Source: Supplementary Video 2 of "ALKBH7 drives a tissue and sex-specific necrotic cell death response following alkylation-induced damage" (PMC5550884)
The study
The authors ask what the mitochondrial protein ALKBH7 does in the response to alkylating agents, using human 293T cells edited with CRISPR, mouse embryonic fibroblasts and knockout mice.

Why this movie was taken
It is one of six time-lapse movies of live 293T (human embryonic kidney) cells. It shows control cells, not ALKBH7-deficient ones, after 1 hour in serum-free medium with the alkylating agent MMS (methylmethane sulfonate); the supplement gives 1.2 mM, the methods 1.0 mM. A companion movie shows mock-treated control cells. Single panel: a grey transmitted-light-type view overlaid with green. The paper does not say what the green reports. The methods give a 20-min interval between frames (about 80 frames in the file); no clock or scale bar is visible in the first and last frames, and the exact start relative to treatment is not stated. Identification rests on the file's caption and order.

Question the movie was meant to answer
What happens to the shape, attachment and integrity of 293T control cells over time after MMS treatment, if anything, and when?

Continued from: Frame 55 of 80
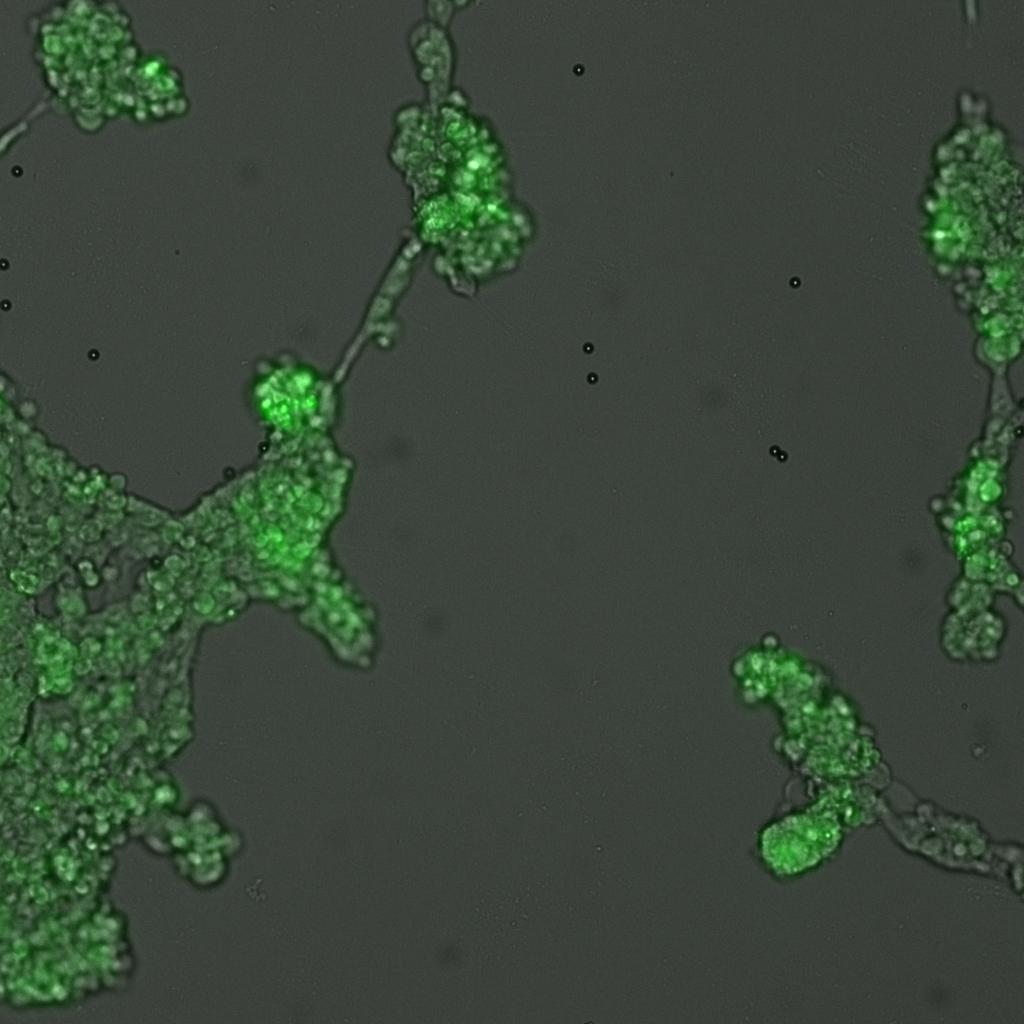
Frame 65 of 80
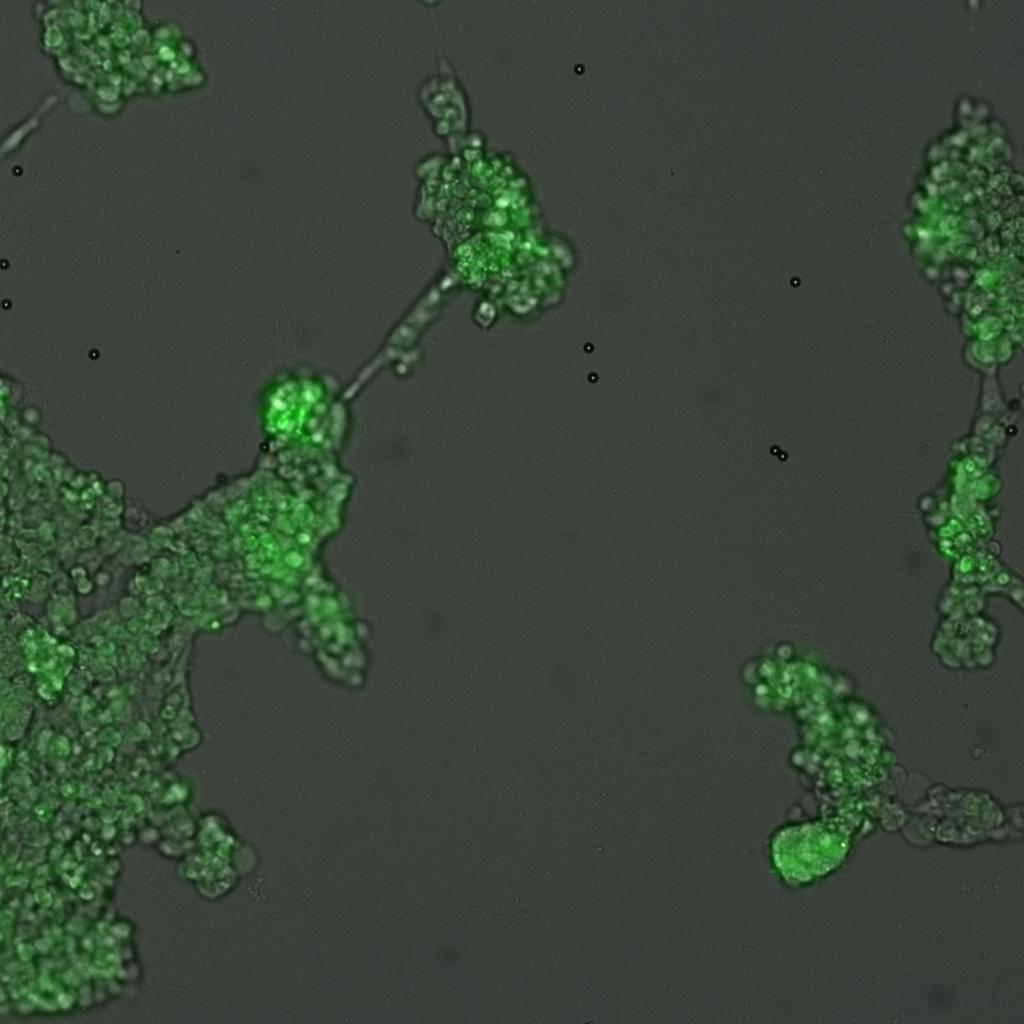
The network is now losing support more than actively contracting, as a second bridge fails over these nominal 3.3 hours. The cell chain above the upper island draws out into a barely visible thread, leaving a rounded remnant on the island. I can't tell whether it has fully parted. The island, which had been drawing toward that chain, reverses and moves away from it, mostly before about frame 63, while the lower bridge swings with it at nearly constant length. The reversal suggests the chain had been holding the island under load; recoil toward its remaining tether, or release from weak anchors, would move it without ATP-driven shortening.

The lower-right bridge weakens too. Its near end shrinks away from the island until the two are linked mainly through pale blebs. The left sheet's join to the central junction stays about as thick as before.

Blebs persist, and a large, pale one appears late on the lower lobe beside the left sheet. This adds to the evidence for local fluid-filled swelling, in necrosis or late apoptosis. The ovoid cell shortens into a rounder body but remains smooth and evenly fluorescent. Most cells still retain signal, so general leakage remains unproven.

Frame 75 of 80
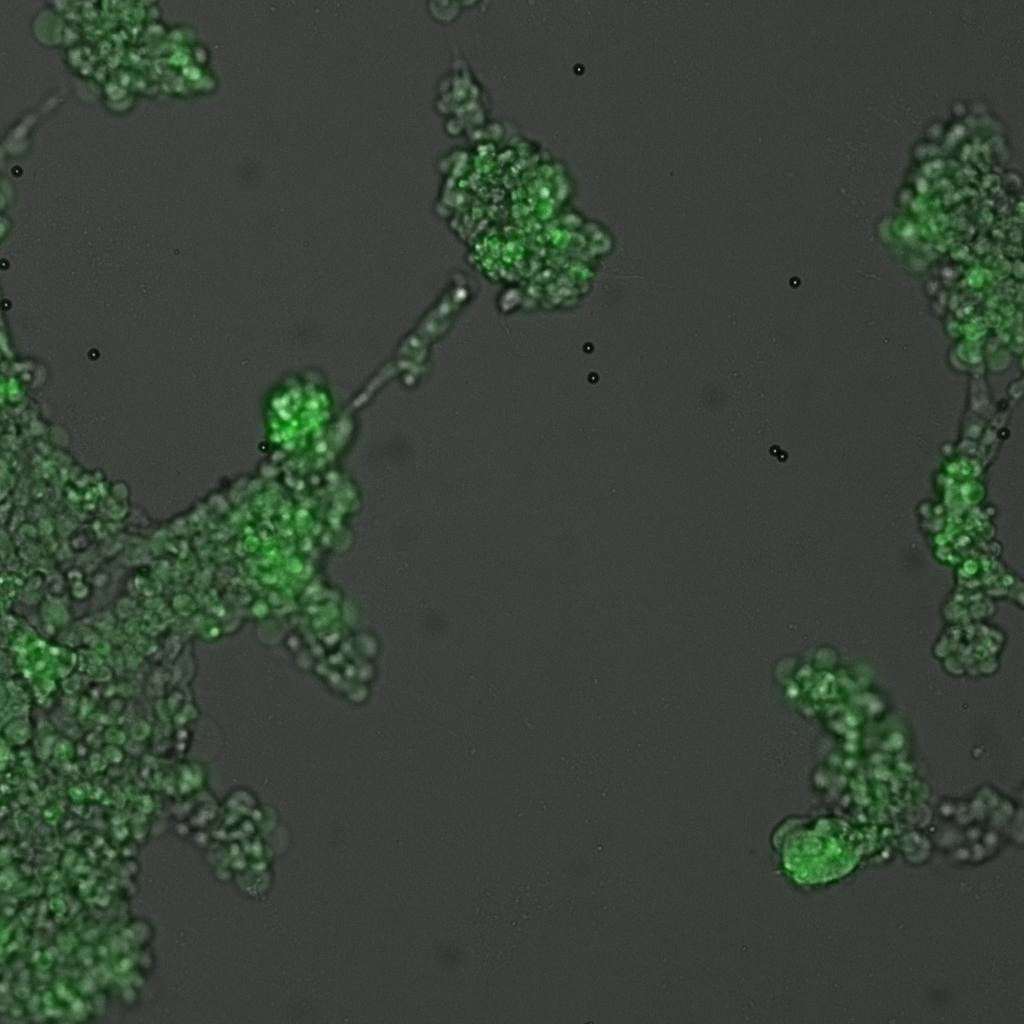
The network is coming apart with little stored tension left. Over these nominal 3.3 hours the upper island stays joined to its lower bridge at first, then separates between about frames 72 and 74. The freed bridge keeps nearly its full length, whereas the earlier severed sheet recoiled. Its cells have probably lost contractile pull, although residual grip on the dish could also hold them. The island moves away, so recoil toward this bridge cannot explain its whole movement; weak anchorage or pull from elsewhere must contribute. The lower-right bridge has also let go of its island: a gap is visible in the sharp view at frame 73.

Membrane swelling continues. The lower-right ovoid cell, the last smooth holdout, bulges a pale margin beside its bright body from about frame 67. Large blebs also stand out on the upper-left island and at the left sheet's edge. The island's bleb is faintly fluorescent; if the reporter is soluble, cytoplasm is entering an enclosed bleb. Most cells still retain signal, and the dimming in places may be focus, so general rupture remains unproven and necrosis versus late apoptosis unresolved.

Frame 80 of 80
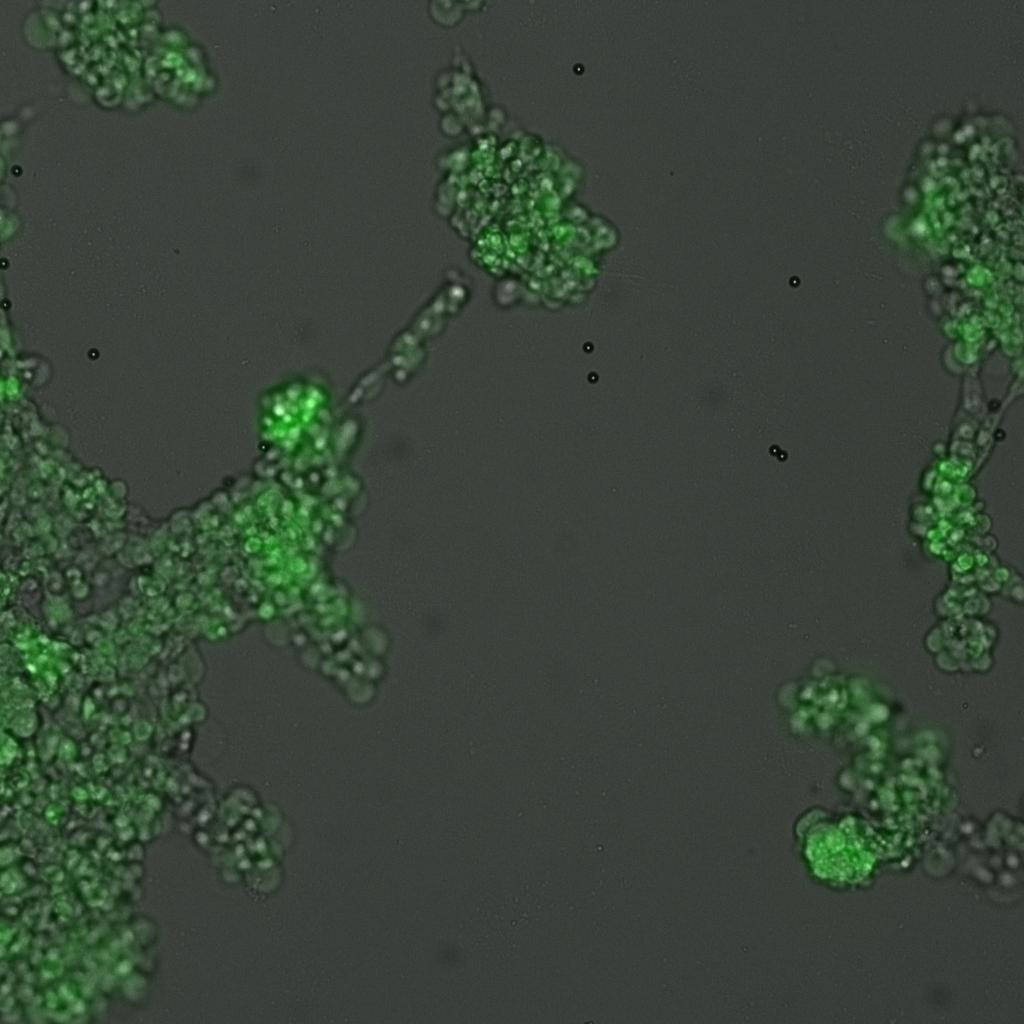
By the end, about 26 nominal hours in, the cells have not re-spread or reabsorbed most of their blebs, so the injury looks irreversible in most of them. Over these last 1.7 hours the islands mainly drift on weak anchorage. The lower-right island slides toward its chain, bringing its blebs back beside the bridge it had parted from, with its upper arm curling. Near the upper-left island, the thick part of a thin process draws back but a fine thread still ties it to the island, so some elastic or contractile pull remains. The freed bridge barely moves, which supports lost tension or residual grip.

The ovoid cell becomes more compact as pale blebs persist around it, probably membrane separating from a shrinking cell body. Its late granularity varies with focus. The adjacent pale cluster stays nearly signal-free, but it was already dim at the start, so this is not evidence of leakage.

Most cells still hold signal. The movie shows delayed retraction, blebbing and detachment. Mock-treated control cells in the companion movie spread and grow without general blebbing over the same number of frames, so MMS is the likely cause. Shape alone cannot settle PARP1-linked necrosis versus apoptosis, or establish ALKBH7's role.

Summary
293T cells stay spread by coupling actin tension to the dish and to one another, which requires ATP and intact membranes. In other work, MMS damage can overactivate PARP1 and drain that energy (PMC3889832, mouse L929 cells at a much higher dose); none of these steps is visible here. Times are nominal, counted from the first frame.

Most cells kept their spread for about 3.7 hours, filling gaps, and at least one divided; early collapse was limited to a few cells. By 6.3 hours islands were contracting and many cells blebbed; by 8.3 hours blebbing ran through the sheets and covered area had fallen by about a third. By 11.7 hours many blebs were rounder and lasting, suggesting failed cortical repair. Intercellular bridges outlasted normal cell shape, but one snapped with recoil at 15.7–16.0 hours and another separated with little recoil at 23.7–24.3 hours; a third, at the lower right, had also parted by about 24 hours. By 26.3 hours the islands were compact, blebbed and weakly anchored, without general recovery. Most cell masses still held fluorescence, so a prolonged loss of shape and adhesion is clearer than widespread rupture.

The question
The movie answers this partly. It clearly shows changes in shape and attachment: spread sheets in frames 1–12, retraction and blebbing by frame 20, general blebbing by frames 26–36, and compact, poorly attached clusters with parted bridges in frames 49–80. Many cells nevertheless remain joined and on the dish.

Membrane integrity is less certain. Persistent pale blebs suggest damage. One small shed body lost all signal between frames 24 and 25, and a bright round body spilled its signal into a blister at frames 32–33 before fading. But most signal persists, total fluorescence above background stays roughly steady, and the reporter is unspecified. Death is likely, but its type is unresolved. The mock-treated field keeps spreading and growing without general blebbing, and another MMS-treated control line blebs on a similar schedule, so MMS is the likely cause. ALKBH7's role needs the deficient cells.

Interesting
Cells spread before collapsing. Mock-treated cells also spread over the same frames, so this is probably recovery from the serum-free treatment, while damage signalling builds unseen. I am confident of the spreading, less so of its cause. Imaging PARP activity and ATP in the same cells, with and without serum, would test it.

One cell divided in the first hours, while another held an apparent metaphase plate for about two hours and a third stayed round until the sheet blebbed. Damage may delay mitosis, but this is a guess from three cells. Timing mitosis with a chromatin label in mock and MMS-treated cells would test it.

One brightly fluorescent ovoid body, possibly more than one cell, stayed mostly smooth until about frame 67 while its neighbours blebbed. It may have had less damage, a different cell-cycle state or more NAD. Its delay is fairly clear; the explanation is a guess. Tracking a cell-cycle reporter and NAD sensor against time of blebbing would test it.

Blebbed clusters kept signal for many hours, and the first and last bridges to part behaved differently. Cells may lose cortical repair and then tension well before their membranes rupture. I am moderately sure of that order, because dish grip could also limit recoil and the reporter might not be soluble. Membrane-impermeant dye, released LDH, caspase reporters, and laser-cut bridges with or without myosin or PARP inhibitors could separate these steps.

